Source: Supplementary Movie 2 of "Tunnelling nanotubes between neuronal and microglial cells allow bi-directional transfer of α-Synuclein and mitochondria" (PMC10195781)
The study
The authors co-culture human SH-SY5Y neuroblastoma cells ("neuronal cells") with human HMC3 microglia. They ask whether TNTs, thin F-actin-containing membrane bridges held above the substrate, form between them and whether they carry cargo.

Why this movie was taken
It is the live-imaging part of the α-synuclein transfer assay. SH-SY5Y cells were loaded for 16 h with sonicated α-synuclein fibrils tagged with Alexa Fluor 488, then co-cultured for 24 h with HMC3 cells given no fibrils. Green reports α-synuclein fibrils. A far-red actin stain was also recorded but does not appear to be shown, so cell outlines and TNTs are not directly marked. Left: green on black. Right: apparently the upper part of the same field in inverted grey (signal dark); the area below is blank. Cells are not labelled in the frames. The yellow arrowhead marks a particle chosen by the authors. Spinning disk, 60X, one frame per minute, clock 00:00:00 to 00:30:00 (30 min). Scale bars 10 µm.

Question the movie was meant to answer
How do α-synuclein particles, including the marked one, behave over 30 min in this co-culture?

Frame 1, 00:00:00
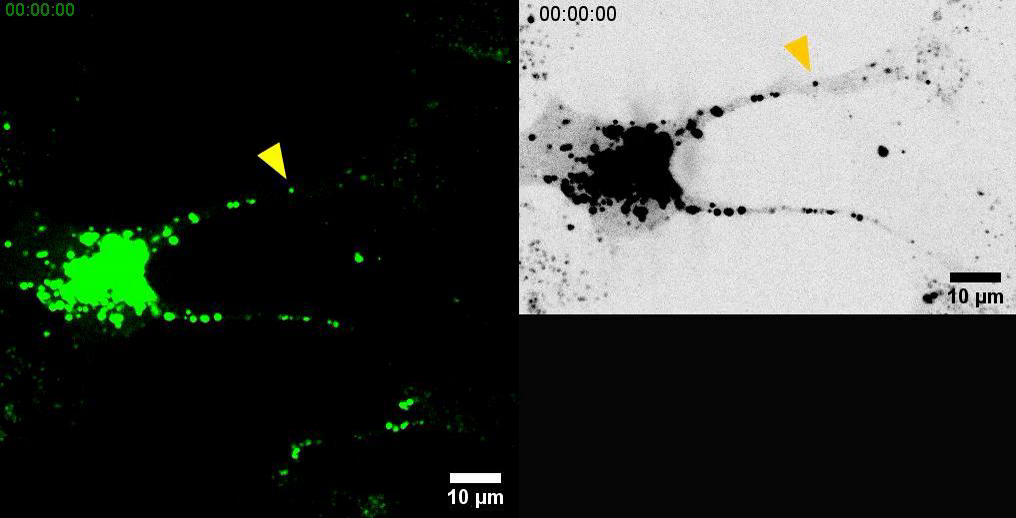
The cell at the centre is probably a SH-SY5Y donor packed with α-synuclein fibrils, though nothing in the frame labels its type. Neuronal cells take up such fibrils by endocytosis and, in other work, hold them mostly inside lysosomes whose function the fibrils impair (PMC8291706). That fits the picture here: α-synuclein fills a dense, saturated mass in the cell body, with separate round vesicle-like particles around it.

The cell extends two long processes, each carrying a row of particles. Larger particles sit near the cell body and smaller ones farther out. The marked particle lies alone in the upper process, about 30 µm from the central mass. In the inverted view, faint signal outlines this process as it widens toward a region of small, dim puncta, probably another cell, perhaps a microglial recipient that already acquired α-synuclein during the 24 h of co-culture. The lower process also continues past its bright particles as a thin, faint line that curves almost to other loaded structures, so both processes seem to reach toward neighbours.

Motors could carry such vesicles along microtubules in a neurite or along actin in a TNT. Without the actin channel, and with the upper process looking fairly broad in its distal part, I can't tell which this is. The movie tests whether particles stall, shuttle or travel outward into a neighbour. One frame shows only where they are, with no motion or transfer yet.

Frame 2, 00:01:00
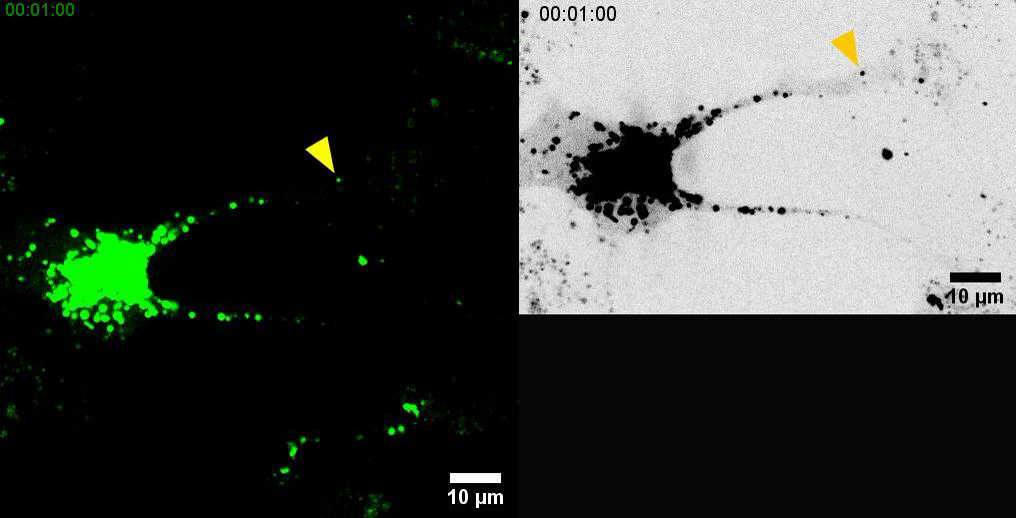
The marked α-synuclein particle is probably being carried outward by a motor. If the arrowhead follows the same particle, it has moved about 9-10 µm along the upper process in one minute, a net 0.16 µm/s. An endosome-sized particle diffusing in cytoplasm would typically cover only a micrometre or so, and a lone detached particle nearby barely shifts, so drift of the field doesn't explain it. Kinesin on microtubules with pauses, or myosin on actin, could each give this net speed, so it does not settle neurite versus TNT.

Traffic is not uniform. Two or three particles behind the marked one have advanced little, while particles have regrouped at the process base. The lower process has lost its bright distal particles, through return toward the cell body or leaving focus; one-minute sampling can't tell which.

The marked particle is now about 40 µm from the central mass but still short of the distal puncta, so no transfer is shown.

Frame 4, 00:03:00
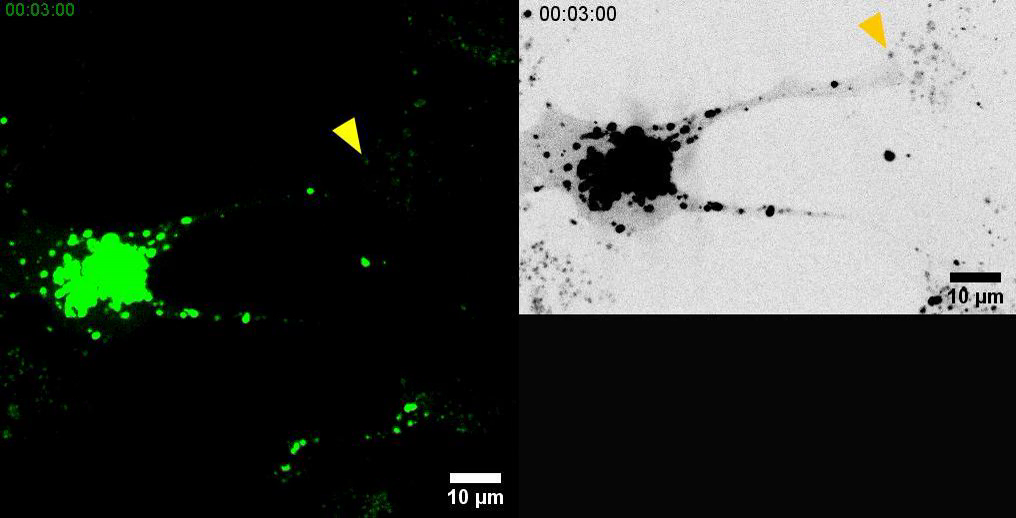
The marked α-synuclein particle is still moving outward but slowing: about 5 µm in the first minute of this interval and 2-3 µm in the next, so its average falls from roughly 0.16 to 0.04 µm/s. It now sits on the edge of the process's faint, flared end, close to the dim distal puncta, and it is much fainter. The particle may have left the focal plane within this wider end, or begun to climb over or into the neighbour; the detached particle stays put and bright, so this is not drift or general defocus. A true transfer can't be claimed without cell borders, and among similar puncta its identity now rests largely on the arrowhead.

Behind it, a larger particle has probably travelled about 15 µm outward, while the middle of the upper process has lost its bright particles. The proximal lower process rearranges without clear net export. On the faint line that continues it, however, bright particles appear close to the loaded structures at 2 min, and only a dimmer one is left at the first of these spots a minute later. They could have come from either end. Such independent movements suggest individual motor-driven runs and pauses rather than bulk flow.

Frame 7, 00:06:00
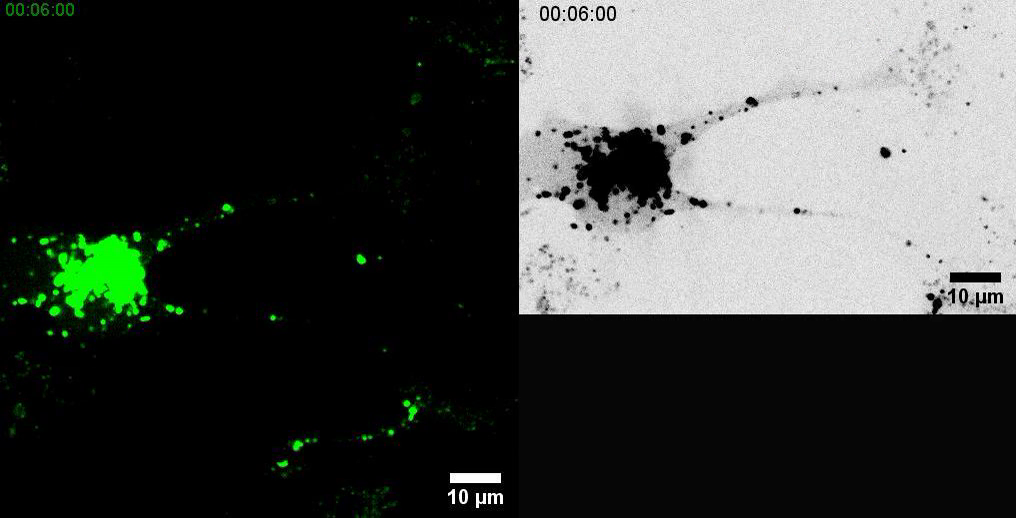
The marked α-synuclein particle is probably still moving actively, but its identity becomes doubtful. It covers about 3 µm from 3 to 4 min (0.05 µm/s), along the edge of the donor process's flared end. At 5 min the arrowhead points about 6-7 µm farther on (0.11 µm/s), among the distal puncta. If that is the same particle, the earlier slowing was no permanent stall and the path fits entry into a neighbour, though movement over its surface or in an unseen extension remains possible. But a dim punctum already lay only about 1.5 µm from that spot at 4 min, so the arrowhead may have switched to a resident particle. It is gone at 6 min, and I can't re-identify the particle.

On the faint line continuing the lower process, an α-synuclein particle appears at 5 min, then shifts about 4 µm toward the loaded structures by 6 min. A 20 µm run in one minute from the donor's process would suit a microtubule motor. Other particles already occupied the far part of this line, so it may instead have come back from that side; its origin wasn't sampled. Larger particles also re-enter the middle of both processes from near the cell body, so the donor keeps resupplying them.

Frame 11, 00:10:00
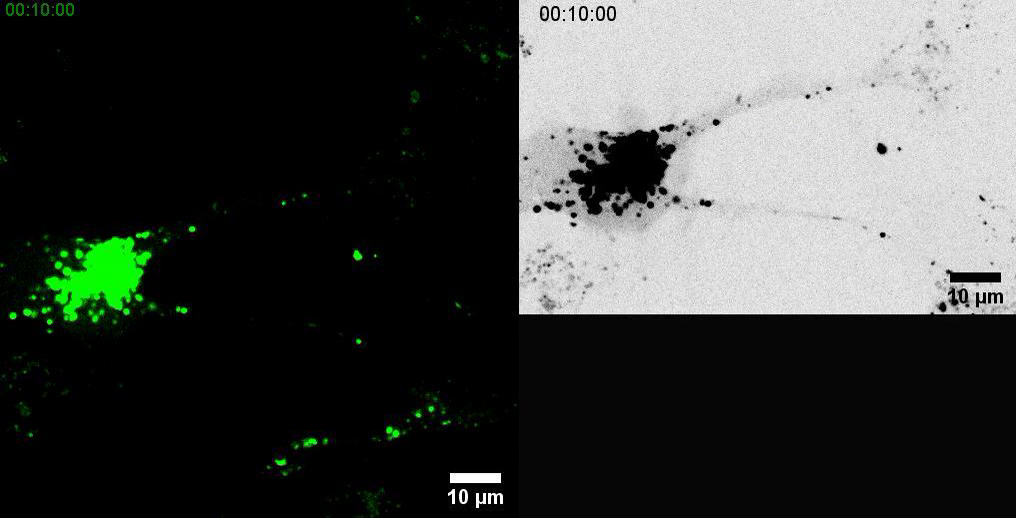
The donor's α-synuclein particles are shuttling rather than streaming one way. The particle on the far part of the lower process's faint track seems to advance about 5 µm more by 7 min, then reverse and come back 3-4 µm per minute, ending roughly 10 µm nearer the donor. If it is one particle, neither outward delivery nor its donor origin is established. It keeps to the same faint line in both directions, which suits a single continuous track between the process and the loaded structures.

In the upper process, smaller particles progress outward in steps, with pauses of a minute, and one reaches the distal part. The large particle leaves mid-process by 7 min; it may have run back about 12 µm to the base or left focus. Such reversals would suit opposing kinesin and dynein on microtubules, though motors on mixed-polarity actin could also produce them.

Among the distal puncta, a bright α-synuclein particle appears at 7 min about 2 µm from where the arrowhead last pointed, and a punctum remains within about 1 µm of that place to 10 min. It could be the marked particle, now held in a neighbour. Nothing bright was there at 6 min, so I can't link the two and transfer stays unproven.

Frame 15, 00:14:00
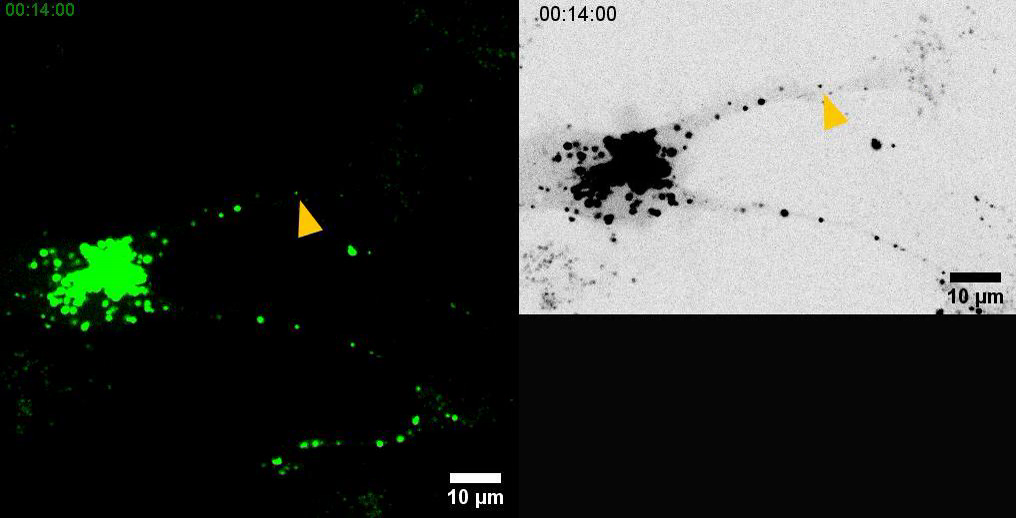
The donor is still sending α-synuclein particles out singly, by start-and-stop transport. The arrowhead is back, now mid-way along the upper process, more likely on a second particle, though a return of the first can't be excluded. This one creeps about 2 µm outward from 11 to 12 min, then covers about 6-7 µm in each of the next two minutes (roughly 0.03, then 0.11 µm/s). It ends about 33 µm from the central mass, still well short of the distal puncta, so again no transfer is shown.

A larger particle ahead barely moves until 13 min; by 14 min it may have run about 12 µm back toward the donor, or been replaced by one arriving from behind. The marked particle passes its earlier position without being held up.

Particles also spread along the lower process: one probably advances about 11 µm, then 2 µm, then pauses. By 14 min several bright particles are strung along the faint line that links this process to the loaded structures beyond. They strengthen the case for a working, continuous track there, but do not prove a TNT or membrane continuity.

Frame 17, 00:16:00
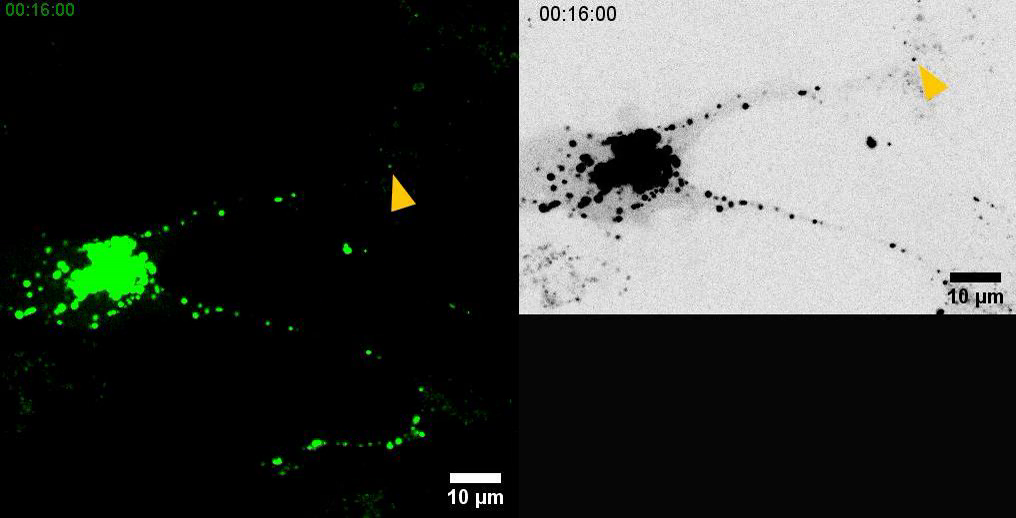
The donor's marked α-synuclein particle is probably on its fastest sustained outward run so far, at least to 15 min. If the arrowhead follows one particle, it covers about 12 µm by 15 min and 7 µm more by 16 min (0.20, then 0.12 µm/s), well above diffusion and suited to motor transport with short pauses. Identity is not secure. A dimmer particle lay ahead at 14 min, only 4-5 µm from where the arrowhead is a minute later. At 15 min, another bright particle already sat among the distal puncta, less than 1 µm from where the arrowhead points at 16 min, so the last step may be a switch to that one.

The particle marked at 16 min lies about 50 µm from the central mass, among the distal puncta. This is the second time the arrowhead has reached that region, which would fit a repeatedly used path toward a probable neighbour. Without membrane or actin signal, it can't show whether the particle entered that cell, lies on it, or remains in the process tip.

Meanwhile the donor reloads both processes. Several particles clustered at the lower process's base at 15 min probably spread into it as a row by 16 min, so supply seems to come in bursts.

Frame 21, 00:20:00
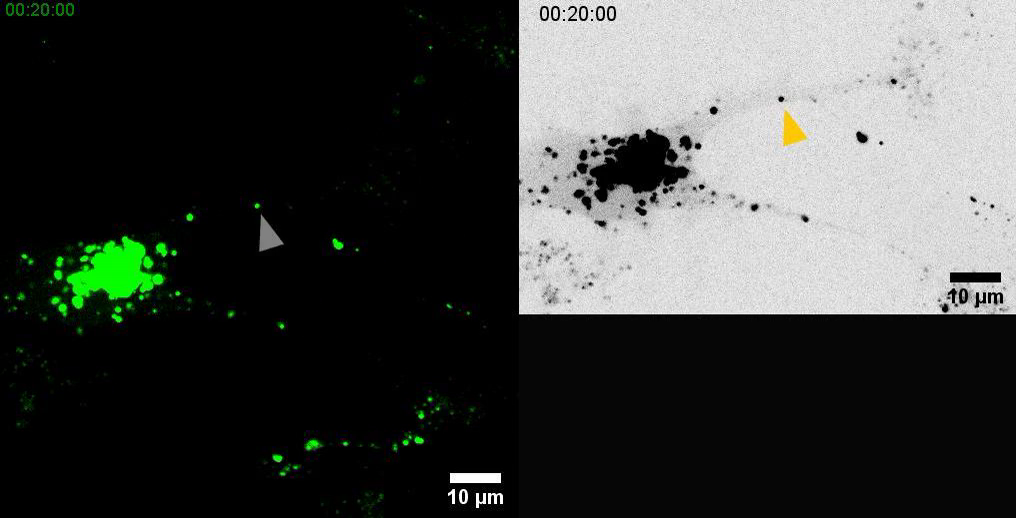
The donor empties its upper process and then refills it, so its burst-like supply is better read as alternating clearance and reloading. The bright row is largely gone by 17 min, larger particles gather at the base, and by 18 min few remain mid-process. The faint process and a few distal puncta stay visible, so wholesale defocus is unlikely; return on dynein-type motors is plausible, though one-minute steps can't trace each particle.

New particles enter by 19 min. The arrowhead returns at 20 min, about 23 µm from the central mass, probably on a newly dispatched particle that covered about 7 µm in the last minute (0.12 µm/s). The earlier marked particle can't be followed, so its transfer remains unresolved. A brighter particle now sits at the edge of the distal puncta, having arrived or come into focus.

Particles string along nearly the whole lower process at 18 min, yet its outer half is almost empty a minute later. The structures beyond show no clear gain in puncta over the same minutes, so this clearance is not matched by a visible delivery. Return toward the cell body, loss of focus and merging with structures already loaded can't be separated.

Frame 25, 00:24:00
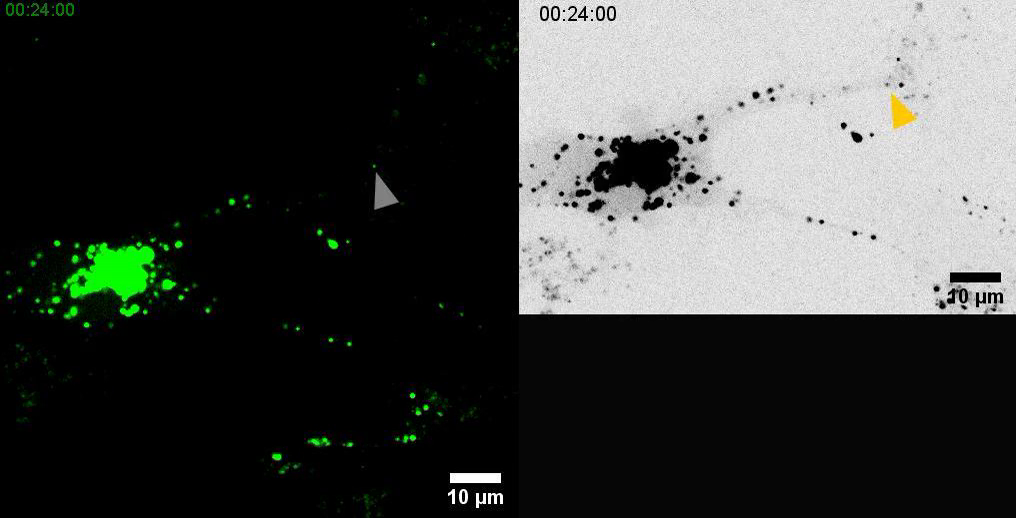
The donor's α-synuclein transport carries a third marked particle toward the distal region. It moves outward about 8, then 7 µm per minute (roughly 0.13 and 0.11 µm/s) to 22 min, consistent with sustained motor-driven travel. On its way it passes a dim particle that stays parked in the same process, so the two are driven independently. From 23 min the two panels' arrowheads mark different particles, so its identity splits: either candidate implies another 6-9 µm, then almost no movement by 24 min. Both end about 43-46 µm from the central mass, among the distal puncta. The farther candidate lies within 1 µm of a dim punctum seen at 21-22 min, so it may be a resident. Arrest there fits capture in a neighbour or a pause at the process tip, so transfer stays unproven.

Behind it, a larger particle waits, runs about 9 µm, then stalls, while smaller ones refill the process. The lower process fills nearly to the structures beyond at 22 min, then thins; delivery and return remain inseparable.

The "detached" particle is not inert: a smaller one separates from it by about 3 µm, suggesting a cluster, perhaps held by an unseen cell.

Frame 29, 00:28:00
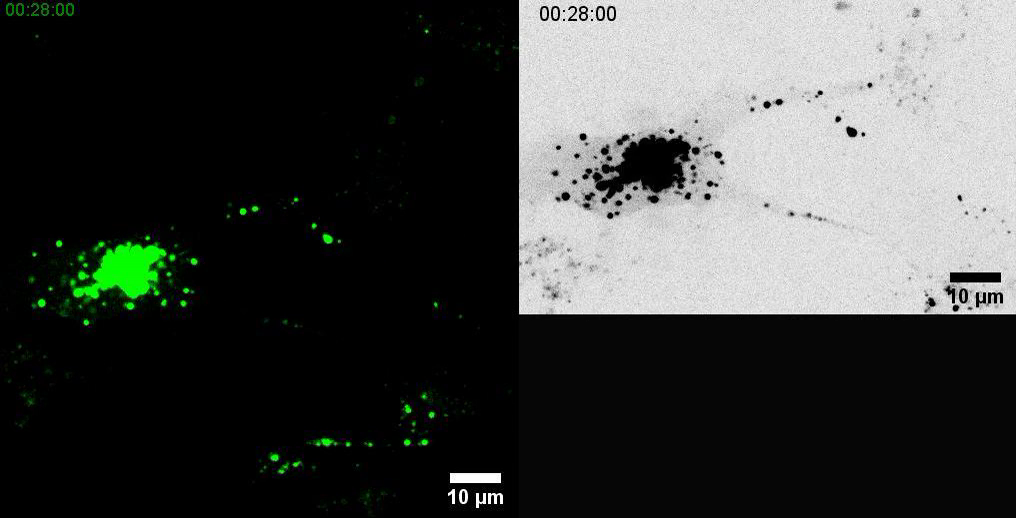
The marked α-synuclein particle has probably gone from long outward runs to local confinement, but its identity stays split. If the remaining arrowhead follows one particle, it barely moves to 25 min, shifts about 5 µm to 26 min, and stays there among the distal puncta at 27 min. Its new place is where the other panel's candidate already sat at 24 min, and a punctum is detectable within about 1.5 µm of that spot in every frame between. So one particle may simply have stayed put while the arrowhead moved to it. Loss of its motor track, or tethering in a neighbour, would fit.

By 28 min the arrowhead is gone, and a dark particle sits at the puncta's near edge, about 5 µm closer to the donor than a similar one a minute earlier. That could be a reversal or a new arrival, so capture and transfer remain unproven.

In the donor's upper process, a large particle stays parked for minutes while others probably run 8-10 µm from the base to join it, so cargoes stop independently. In the lower process, one particle appears near the loaded structures beyond at 27 min, then is lost. By 28 min both process bases and the far side of the cell body are emptier, so outward supply has lapsed again.

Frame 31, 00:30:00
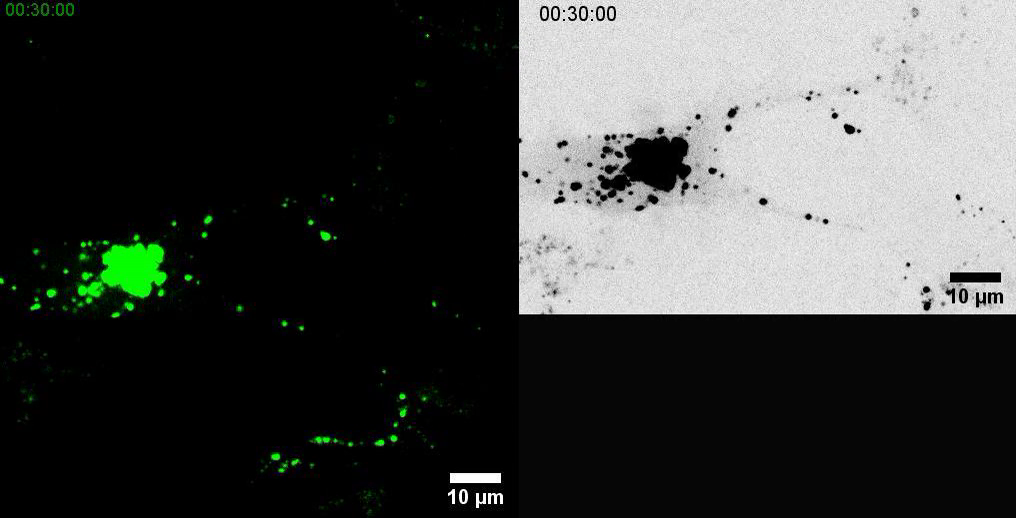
The donor's supply lapse was brief: by 29 min α-synuclein particles file out of the cell body into the lower process. If the bright ones keep their order, the front two advance about 13-14 µm in the next minute (roughly 0.22-0.24 µm/s) and the third about 7 µm. A dimmer particle was already ahead of them; if it leads the row, the steps shrink to about 5-10 µm (0.08-0.16 µm/s). Either reading suits independent motor-driven runs.

In the upper process, the large parked particles have left the middle by 30 min, while a large one lies about 8 µm nearer the donor. It may have run back, or may be newly dispatched. Smaller particles remain farther out. Among the distal puncta, a punctum still sits where the arrowhead last pointed, which fits confinement there if it is the same particle.

A particle now sits between the lower process and the loaded structures beyond, where the particles line up along a curved path. The nearest loaded structures are only about 6 µm away, so it may have come from either side.

Over 30 min, the movie supports active, bidirectional, stop-and-go transport toward probable neighbours. Without reliable particle identity, cell borders or actin, it does not prove entry into microglia or identify a TNT.

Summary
The central cell, probably a SH-SY5Y donor, stores α-synuclein fibrils in a dense mass, probably lysosomal as in other work (PMC8291706), and moves particles from it along two long processes. Marked particles run outward in steps, with net speeds of about 0.03-0.2 µm/s and pauses of a minute or more. The first passes along the upper process to its flared end at 0-4 min and may move among the distal puncta by 5 min. Two more arrowhead-marked runs reach that region, at 14-16 and 20-24 min, about 43-51 µm from the mass. A punctum at or near the last marked site then stays within about 1.5 µm to 27 min. Other particles stop or reverse independently, including one on the outer lower track at 7-10 min. A dim particle stays parked in the upper process for over 20 min while others pass it. The upper process nearly empties at 17-18 min and refills from 19 min; the lower reloads by 29 min. Independent runs and reversals favour opposing motors over diffusion or bulk flow, but the track, microtubule or actin, is unseen. From the first frame a thin, faint line continues the lower process almost to loaded structures, and particles move along it both ways, without proving membrane continuity.

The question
The movie answers partly. α-Synuclein particles move in both directions, stop and restart, and the marked ones travel mainly outward: 0-4, 11-15 and 19-22 min show this best, with reversals and clearance at 7-10 and 17-18 min. The arrowhead probably marks at least three particles. Each run becomes uncertain at its last step: at 5, 16 and 23-26 min a similar punctum already lay within about 1.5 µm of where the arrowhead next points, and the two panels disagree at 23-24 min. The authors' legend describes movement from a neuronal cell to microglia. Marked particles do approach puncta of a probable neighbour, but the frames shown do not establish that they enter it, that it is microglial, or that either bridge is a TNT. That needs cell markers, the actin channel, z-stacks and faster imaging.

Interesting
1. The donor's central mass narrows from roughly 18 to 12 µm, halves in area and shifts 4-5 µm toward the processes by 30 min, mostly because its far side retreats. An isolated cluster keeps its size, so bleaching is unlikely. Dynein-driven clustering, cell movement or rounding could do this. The shift is fairly sure; the cause is not, given saturation and possible focus change. Test with unsaturated z-stacks, LAMP1 and nuclear markers, and dynein inhibition.

2. The "detached" cluster creeps about 8 µm toward the donor and the upper process over 30 min, while its particles rearrange. A large dim spot among the distal puncta and another group beyond the cluster also move about 4 µm that way, but the loaded structures below do not, so this is not drift of the field. Neighbouring cells moving or being pulled toward the donor would fit, as would an unseen protrusion holding the cluster. The movement is clear, the cause a guess. A membrane dye with actin imaging would test it.

3. Large particles mostly stay in the proximal upper process, while smaller ones reach its distal part. Bright areas of about 1 µm² or more make up some 40% of sightings within 25 µm of the cell body and about 11% beyond. The process may filter cargo by size, or large cargo may bind motors differently. I am moderately sure of the pattern, since brightness exaggerates size and the same particle is seen repeatedly. Test by fast tracking of size-sorted fibrils or beads, with process width measured.

